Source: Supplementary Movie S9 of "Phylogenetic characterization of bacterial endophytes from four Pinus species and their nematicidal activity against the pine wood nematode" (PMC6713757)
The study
The authors isolate bacteria living inside needles, stems and roots of Korean pines, make ethyl acetate crude extracts from their cultures, and test in vitro what these do to eggs, juveniles and adults of the pine wood nematode Bursaphelenchus xylophilus.

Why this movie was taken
It is one of a set on L3/L4 juveniles, which also covers water, solvent (3% DMSO in methanol), abamectin and a Bacillus sp. extract. Here the juveniles (average length 208 µm) were given crude extract of Stenotrophomonas sp. at 1,000 ppm in a 96-well plate, about 100 nematodes per 100 µl, and are viewed about 24 h after treatment. Single panel, greyscale transmitted-light microscopy with no fluorescent marker. Seven frames; the printed clock runs from 00:00 to 00:06 s, read here as 0 to 6 s, about 1 s per frame. Scale bar 100 µm.

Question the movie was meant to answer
After 24 h in this extract, what posture do the juveniles have, and which of them, if any, move over a few seconds?

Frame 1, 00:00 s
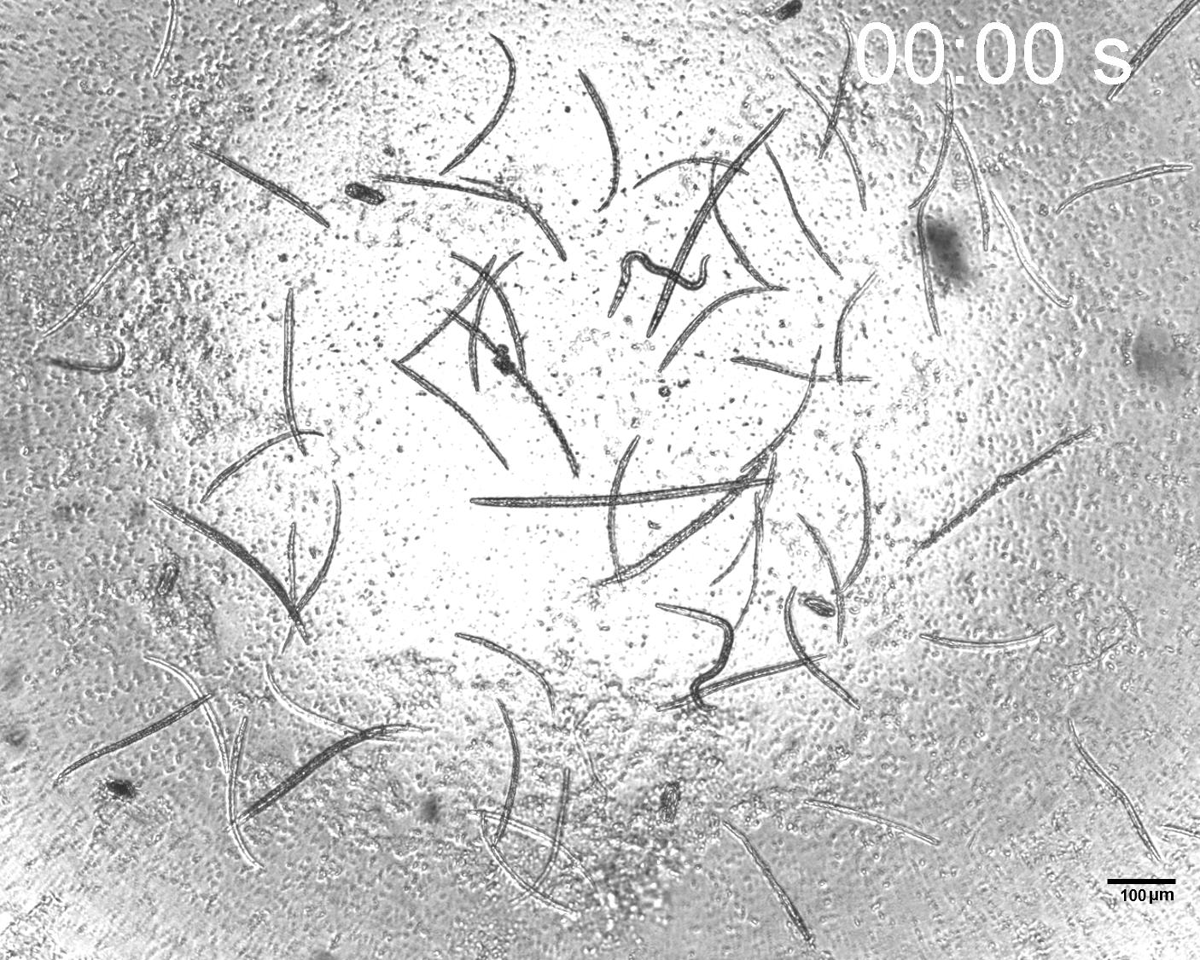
These worms are juveniles of the pine wood nematode, labelled third to fourth stage by the authors, each a tube of longitudinal body-wall muscle working against a pressurised body cavity inside an elastic cuticle. In *C. elegans*, excitatory cholinergic and inhibitory GABAergic motor neurons generate the dorsoventral alternation of body-wall muscle behind undulation (PMC7986531). The experiment asks whether 24 h in *Stenotrophomonas* extract has stopped that cycle.

Most of the roughly 60 juveniles now lie straight or in one shallow arc, unlike those in the paper's solvent movie, most of which are strongly bent or coiled. This suggests that their muscle is no longer producing a wave. It cannot separate death from paralysis: a common criterion for death needs both a rigid body and no response to a needle (PMC10223656), and a single frame cannot even show stillness. Most bodies keep smooth, intact outlines, so the cuticle has not visibly broken down; a few look granular inside, possibly from tissue degeneration or stored lipid.

Two worms differ: one in the upper centre holds several opposing bends, and one in the lower centre is curved into an S, so both are candidates for surviving muscle activity. Another, at the left edge, is hooked at one end. The longest worm, about 450 µm, fits published third-stage lengths (292–688 µm), while bodies near 250 µm overlap published second-stage lengths (208–343 µm; PMC7887269), so the culture may be younger than labelled. The short ovals are probably eggs.

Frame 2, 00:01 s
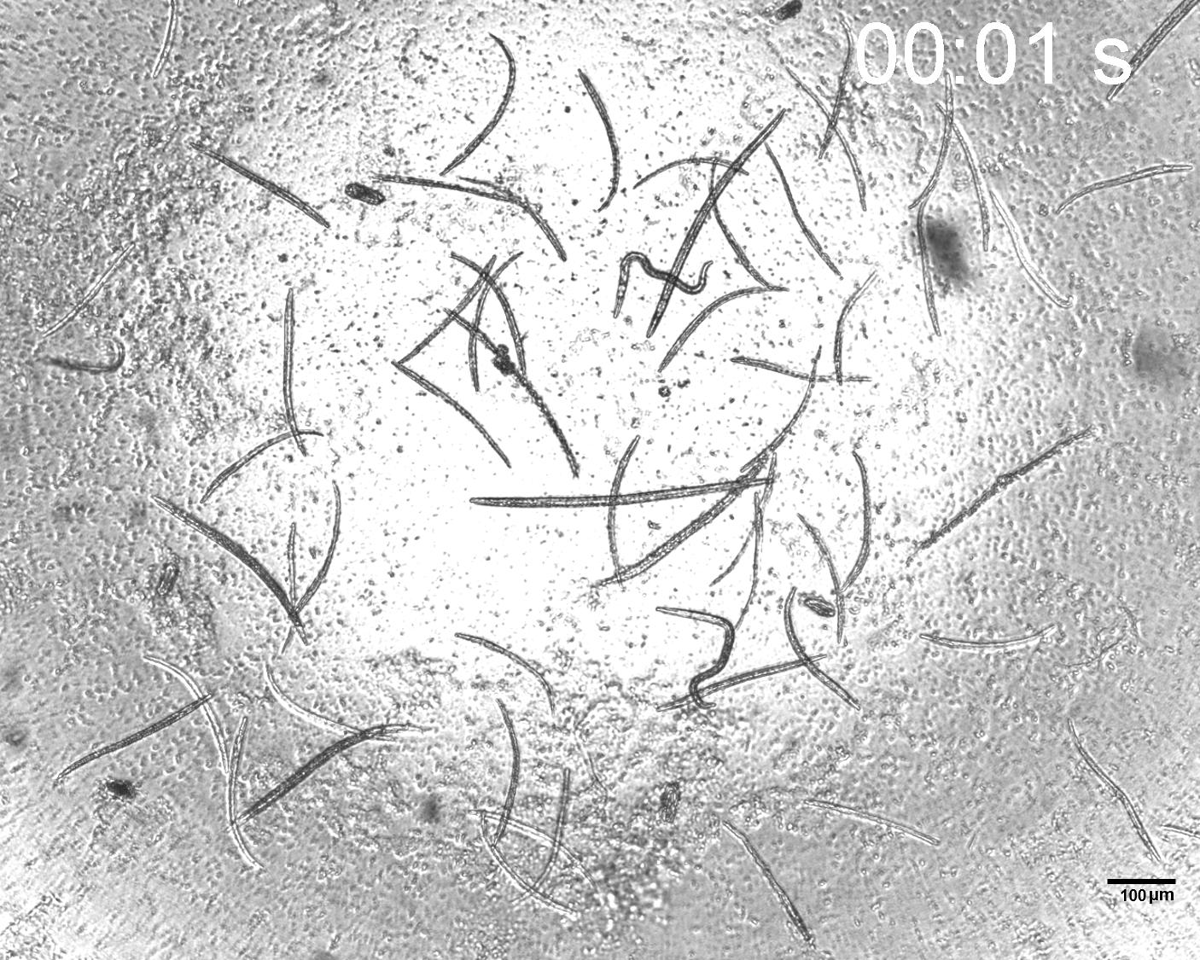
At least one juvenile still has working neuromuscular control after 24 h: the many-bent worm in the upper centre reshapes itself within a second. The bend beside its free arm tightens by roughly 30° between arm and mid-body, while its middle shifts by several micrometres and its hooked end by about 10 µm, close to a body width. The worm crossing it and the debris around it stay put. A current in the well would have carried them together, so its own body-wall muscle is probably doing this, with one side shortening as the other relaxes. This is weak bending: in the paper's solvent movie, juveniles change most of their posture within a second.

The S-shaped worm's free arm swings by about 7 µm toward its own body, and its lower end also shifts a little, so it is probably active too. The hooked worm does not move.

Almost all straight and gently arced juveniles keep their shape and position, which supports the earlier reading that their muscle makes no wave. One exception is the lower arm of the V beside the upper-left cluster, whose free end pivots by about 4 µm about the contact point; a stiff body pivoting passively could do the same. The thick body in the left-hand fan shifts by 2–3 µm. One second cannot exclude occasional twitches, or paralysis rather than death.

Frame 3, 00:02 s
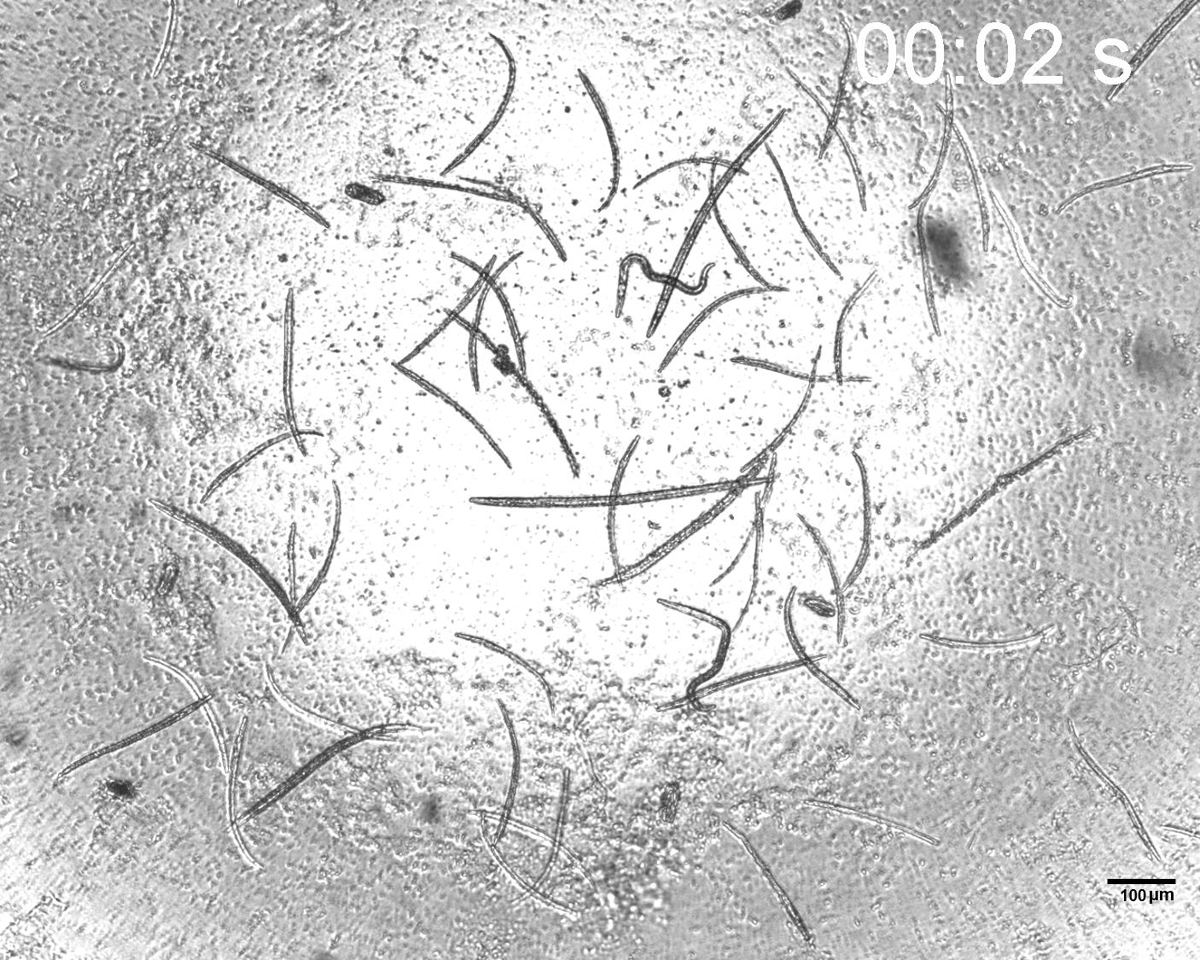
The S-shaped juvenile in the lower centre also has working neuromuscular control, because it reverses the small swing of a second ago. Its free arm now moves by about 13 µm at the tip, away from its body, and the bend behind the arm opens by roughly 10°. That bend shifts about 5 µm sideways and the lower end about 7 µm, while the lower bend moves only about 2 µm and the straight juvenile lying across it stays put.

Opposite swings in successive seconds fit flexing and release by its own muscle, although the elastic body wall could supply part of the opening. No contraction wave is seen passing along the body. Staying in place is not itself a sign of weakness, since juveniles in the paper's solvent movie also thrash vigorously with little net travel; what is reduced here is the extent of bending.

The many-bent worm continues more slowly: the bend beside its free arm tightens by about another 10° and creeps roughly 5 µm closer to the free tip. In the left-hand fan, the outer end of the thick body swings by about 6 µm while its neighbours stay still, making it a possible third mover. The hooked worm shows no movement. Nearly all straight and arced juveniles again hold their posture, consistent with paralysis or death.

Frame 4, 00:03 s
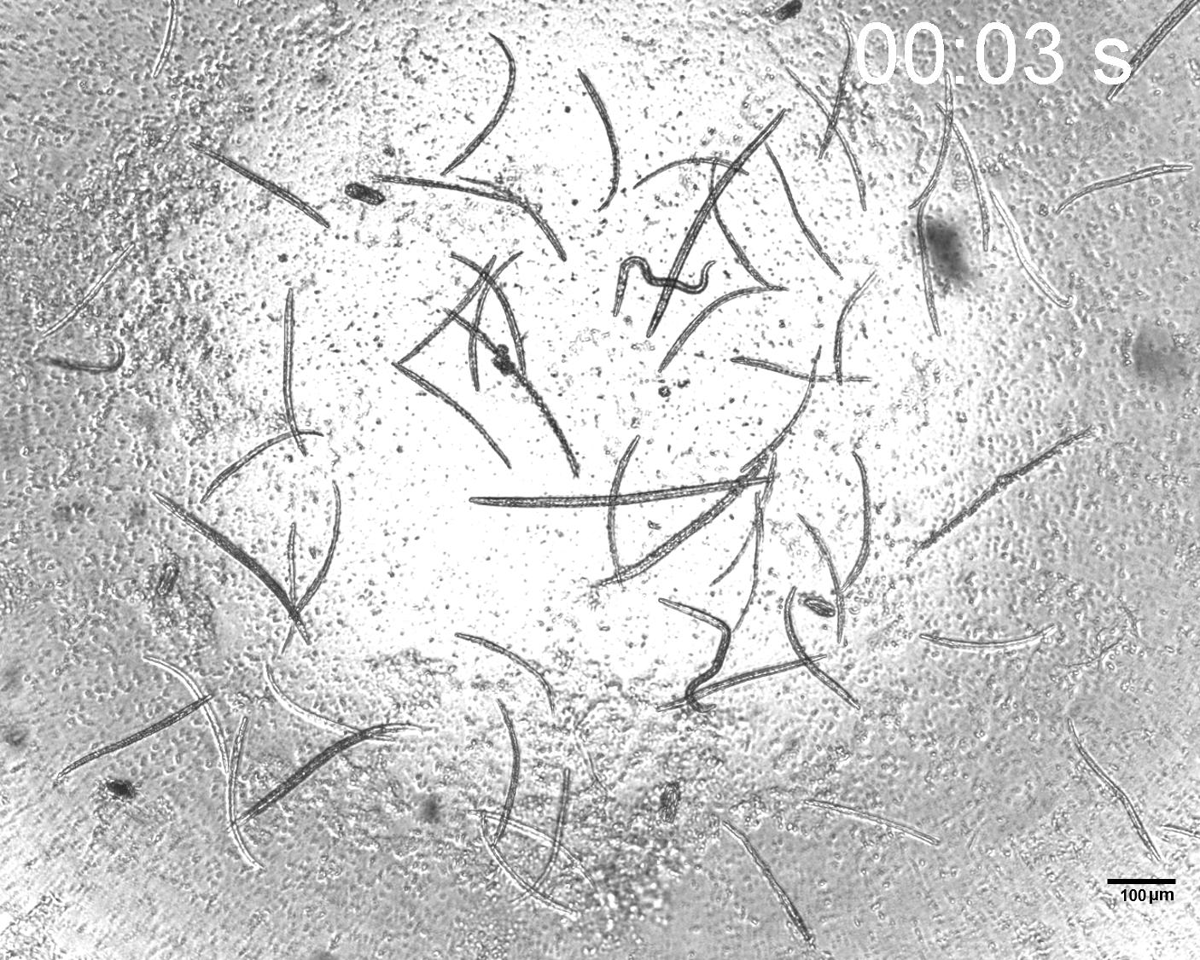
A third juvenile now changes shape: the thick, dark body in the left-hand fan partly straightens. Its outer end swings by about 10 µm while its middle moves about 3 µm the opposite way, and the thin worms overlapping it and the debris beside it stay put. A rigid pivot or a current would not move its ends and middle in opposite directions, so its own muscle is probably involved, though elastic recoil of an arched body could contribute.

The many-bent juvenile makes another small adjustment, so its neuromuscular system is still active. The bend next to its free arm tightens by a few degrees and the opposing bend behind it deepens by roughly 10–15°. The arm's tip moves outward by about 7 µm and the far hooked end barely moves. Over three seconds the first bend has crept about 15 µm along the body toward the free tip, which may be the remnant of a slow contraction wave, but it does not pass along the whole body.

The S-shaped juvenile almost keeps its posture, so its activity comes in bouts. Nearly all other straight or arced juveniles remain still, which fits paralysis or death without distinguishing them.

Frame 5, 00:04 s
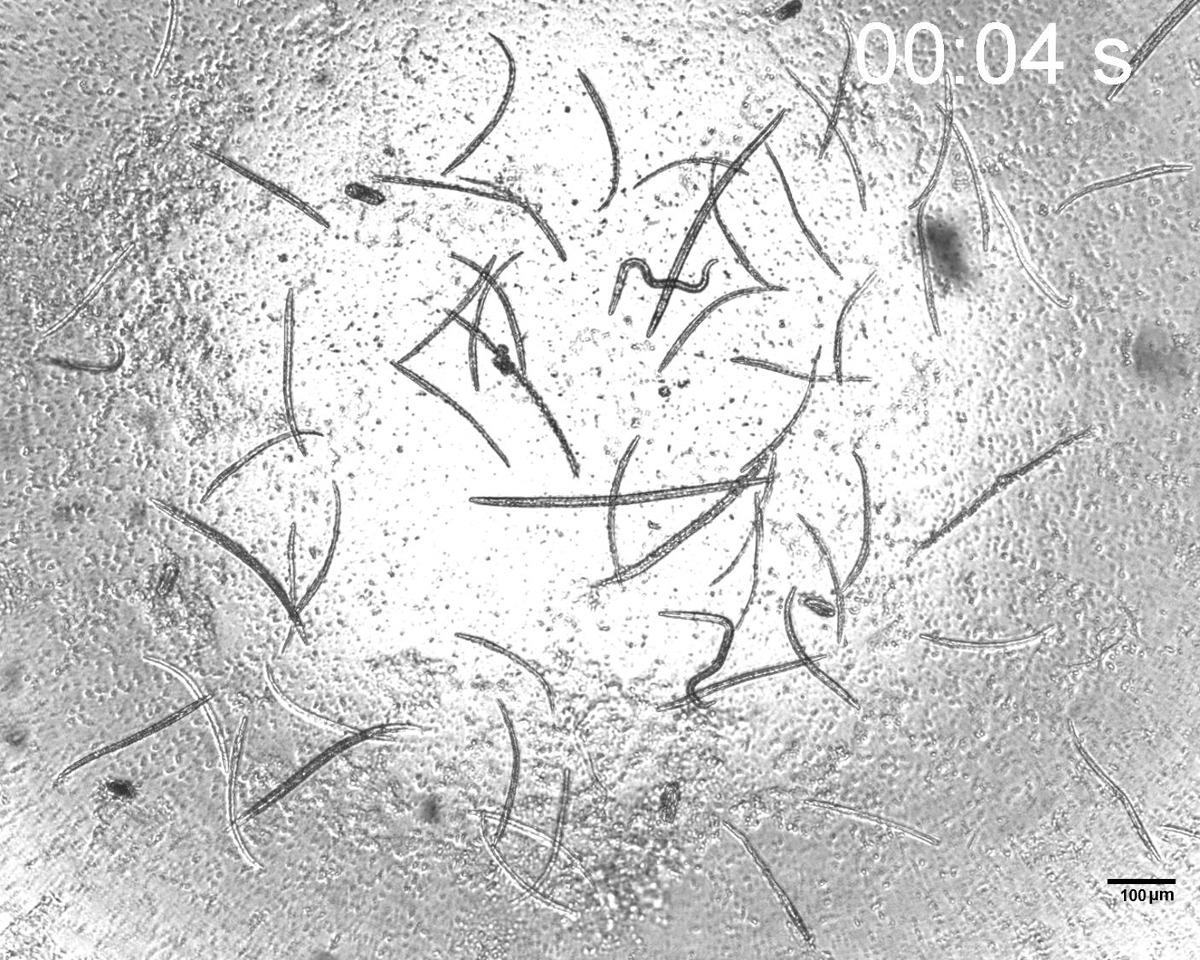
The S-shaped juvenile flexes more strongly than at any point so far, so its body-wall muscle can still contract after 24 h in extract. Its free arm swings by about 20 µm at the tip, toward the middle of its own body, and the bend behind the arm tightens by about 20°. Passive elastic recoil would probably open that bend, so muscle on its inner side is more likely shortening while the opposite side is stretched. The lower bend shifts by only a few micrometres and the lower end by about 8 µm, so the contraction is strongest around one bend and no wave is seen running along the body. The worm makes no headway.

The many-bent juvenile makes only another small adjustment, its free tip moving outward by about 5 µm. In the left-hand fan, the thick dark body bends back into its earlier arch: its outer end returns by about 9 µm and its middle moves about 3 µm the other way. Straightening and re-arching within two seconds, beside still neighbours, supports weak muscle activity in this third worm. Nearly all the other juveniles hold their straight or arced postures, so visible motor activity remains confined to a small minority.

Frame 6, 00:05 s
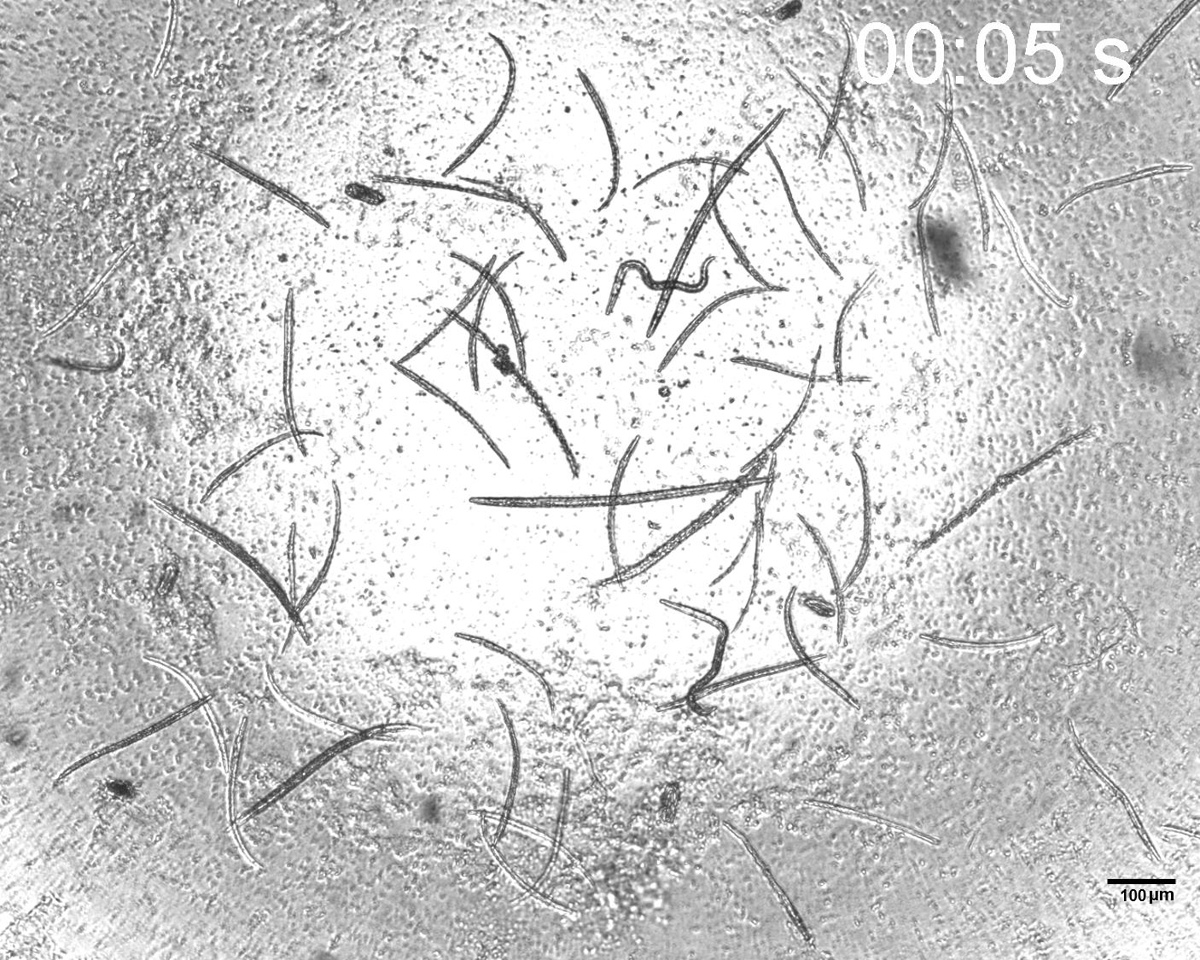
The S-shaped juvenile reverses its last flexion: the tightened bend reopens by roughly 20–25°, and its free arm swings back by nearly 20 µm, away from the body. Its two bends and lower end shift about 10 µm, while the straight juvenile crossing it stays put. Opposing displacements within one body argue against drift and fit internally generated bending. Contraction on the bend's outer side could reopen it, but so could relaxation of the inner muscle with recoil of the pressurised, elastic body wall, so the return stroke alone does not show that both muscle sides work. This is a larger version of the flexion and release between 1 and 2 s, and shows that this worm's muscle is not locked in contraction, yet it gains no clear headway.

The many-bent juvenile's free arm creeps outward by another 4 µm or so, continuing its weak, slow activity. The thick body in the left-hand fan moves by only about 1–2 µm, so its flexing has paused. Nearly all other juveniles stay still.

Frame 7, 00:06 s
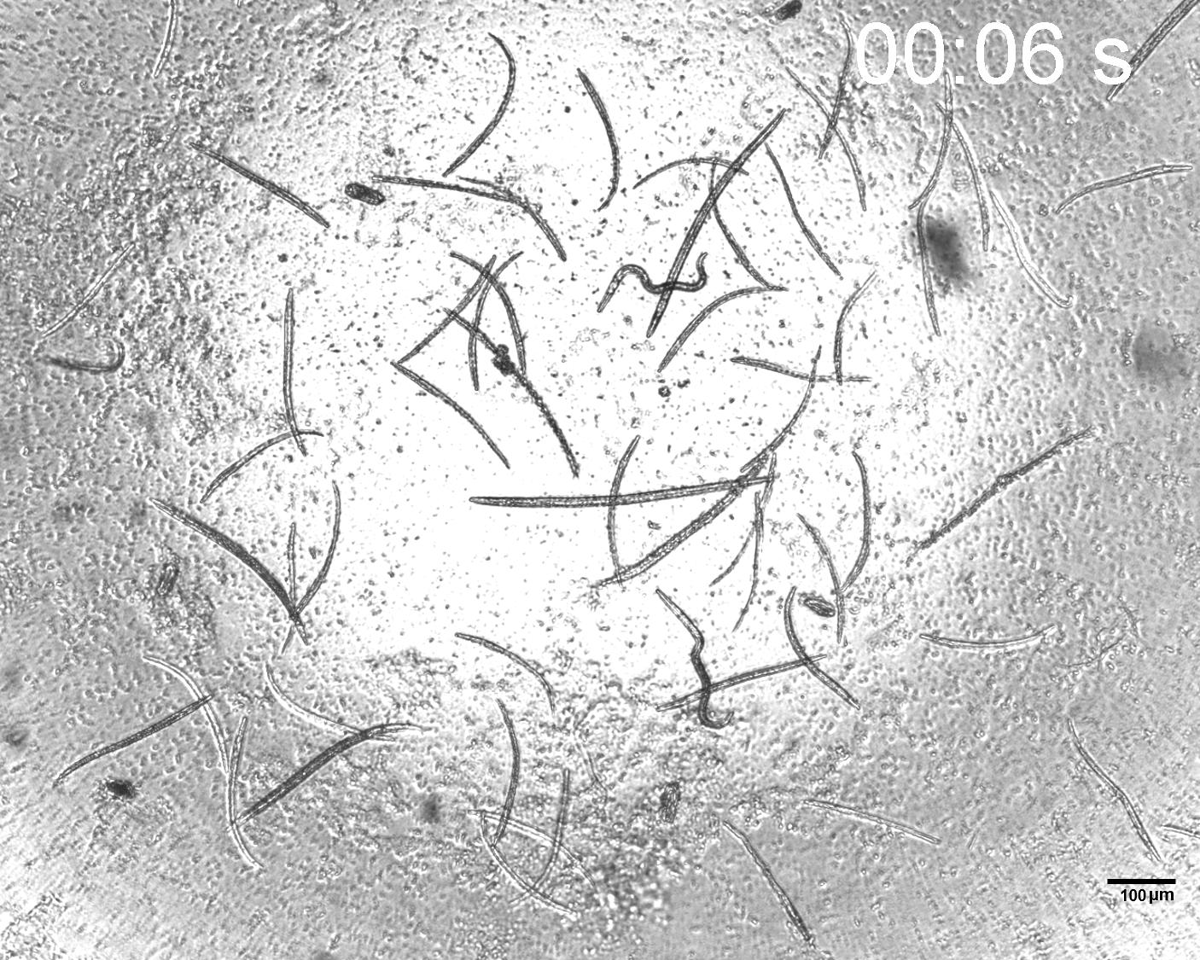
The S-shaped juvenile makes its largest movement yet, so after 24 h its motor system can still reshape much of the body within a second. The angle between its free arm and mid-body opens by about 60° and the upper bend shifts about 35 µm toward the worm's other side. The lower bend is carried about 40 µm outward and the other way, and its already hooked end rotates by roughly 45° without tightening clearly. Elastic recoil could help open the upper bend, but it would not readily create the new opposing bend of about 50° just behind it, so muscle is probably shortening there. Several regions now move together, unlike the mainly local flexion at 4 s, although one-second steps show no wave passing along the body. Both ends move outward as it straightens, without clear progress.

The many-bent juvenile swings its free tip out by about 13 µm, and its hooked end shifts about 10 µm and curls further.

Nearly all the others stay straight or arced, without bending, over six seconds, which fits paralysis or death. Distinguishing them would require a touch or recovery test.

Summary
Nematode body-wall muscle bends a pressurised, elastic body, and swimming normally requires dorsal and ventral contractions to alternate along it. After 24 h in *Stenotrophomonas* extract, most of about 60 juveniles in view lie straight or gently arced and hold that posture from 0 to 6 s, so their muscle produces no visible wave.

Two juveniles are clearly active. The many-bent worm tightens one bend at 1 s, makes small adjustments from 2 to 5 s, and swings its free tip about 13 µm at 6 s; its first bend creeps about 15 µm toward the free tip over the first 3 s. The S-shaped worm flexes slightly at 1 s and releases at 2 s, then flexes by about 20 µm at 4 s and releases at 5 s. At 6 s it opens by about 60° between arm and mid-body and forms a new opposing bend, while its already hooked end rotates. A third, thick worm in the left-hand fan straightens at 3 s and re-arches at 4 s, moving its end by about 10 µm. Crossing worms and debris stay put, so these are probably muscle-driven movements rather than drift, although elastic recoil may contribute. No full body wave is seen.

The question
The movie answers posture and short-term movement clearly, but survival only partly. Most juveniles are straight or shallowly arced in every frame. Two clearly move, the many-bent worm (best seen at 1 and 6 s) and the S-shaped worm (2, 4, 5 and especially 6 s), and the thick fan worm probably moves weakly (3 and 4 s). The hooked worm at the left edge does not move. Shifts of a few micrometres in other straight worms, such as the V's lower arm at 1 s, could be passive, because similar pivots occur in the abamectin movie.

The paper's water and solvent movies look very different: nearly all juveniles bend vigorously, and in the areas that could be measured only about 20–40% of worm outline stays in place from one second to the next, against about 91–99% here and 97–100% in abamectin. Solvent alone therefore does not explain the stillness, although each condition is one field. The legend reports 64% dead and paralysed; here about 95% show no clear movement. Brief viewing, choice of field or scoring by another test could explain the gap. Stillness cannot separate death from paralysis.

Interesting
1. Both clear movers are strongly bent, while almost all straight worms are still. Posture may therefore reflect remaining muscle activity. Confidence is moderate: few worms move, the fan worm is only gently arched, and the hooked worm is bent but still. Scoring posture, then touching each worm and rinsing it to allow recovery, would test this.

2. The S-shaped worm reshapes much of its body only in bouts, whereas solvent controls bend strongly every second. Impaired drive, poor coordination between segments or weak muscle could explain this. Lack of headway is not informative, because solvent controls also thrash largely in place. Confidence that activity is reduced is high for this field; confidence in any cause is low, because 1 s sampling can miss waves. Faster imaging, with muscle calcium imaging in *C. elegans* given the extract, could separate the causes.

3. Several still juveniles meet near their ends, as in the left-hand fan and the V beside the upper-left cluster, whose lower arm pivots about its contact. Sticky secretions or extract residue might hold them, but chance crossing or settling is equally plausible. Confidence is low. Comparing end contacts with random placement and with controls, then applying gentle flow, would test for adhesion.

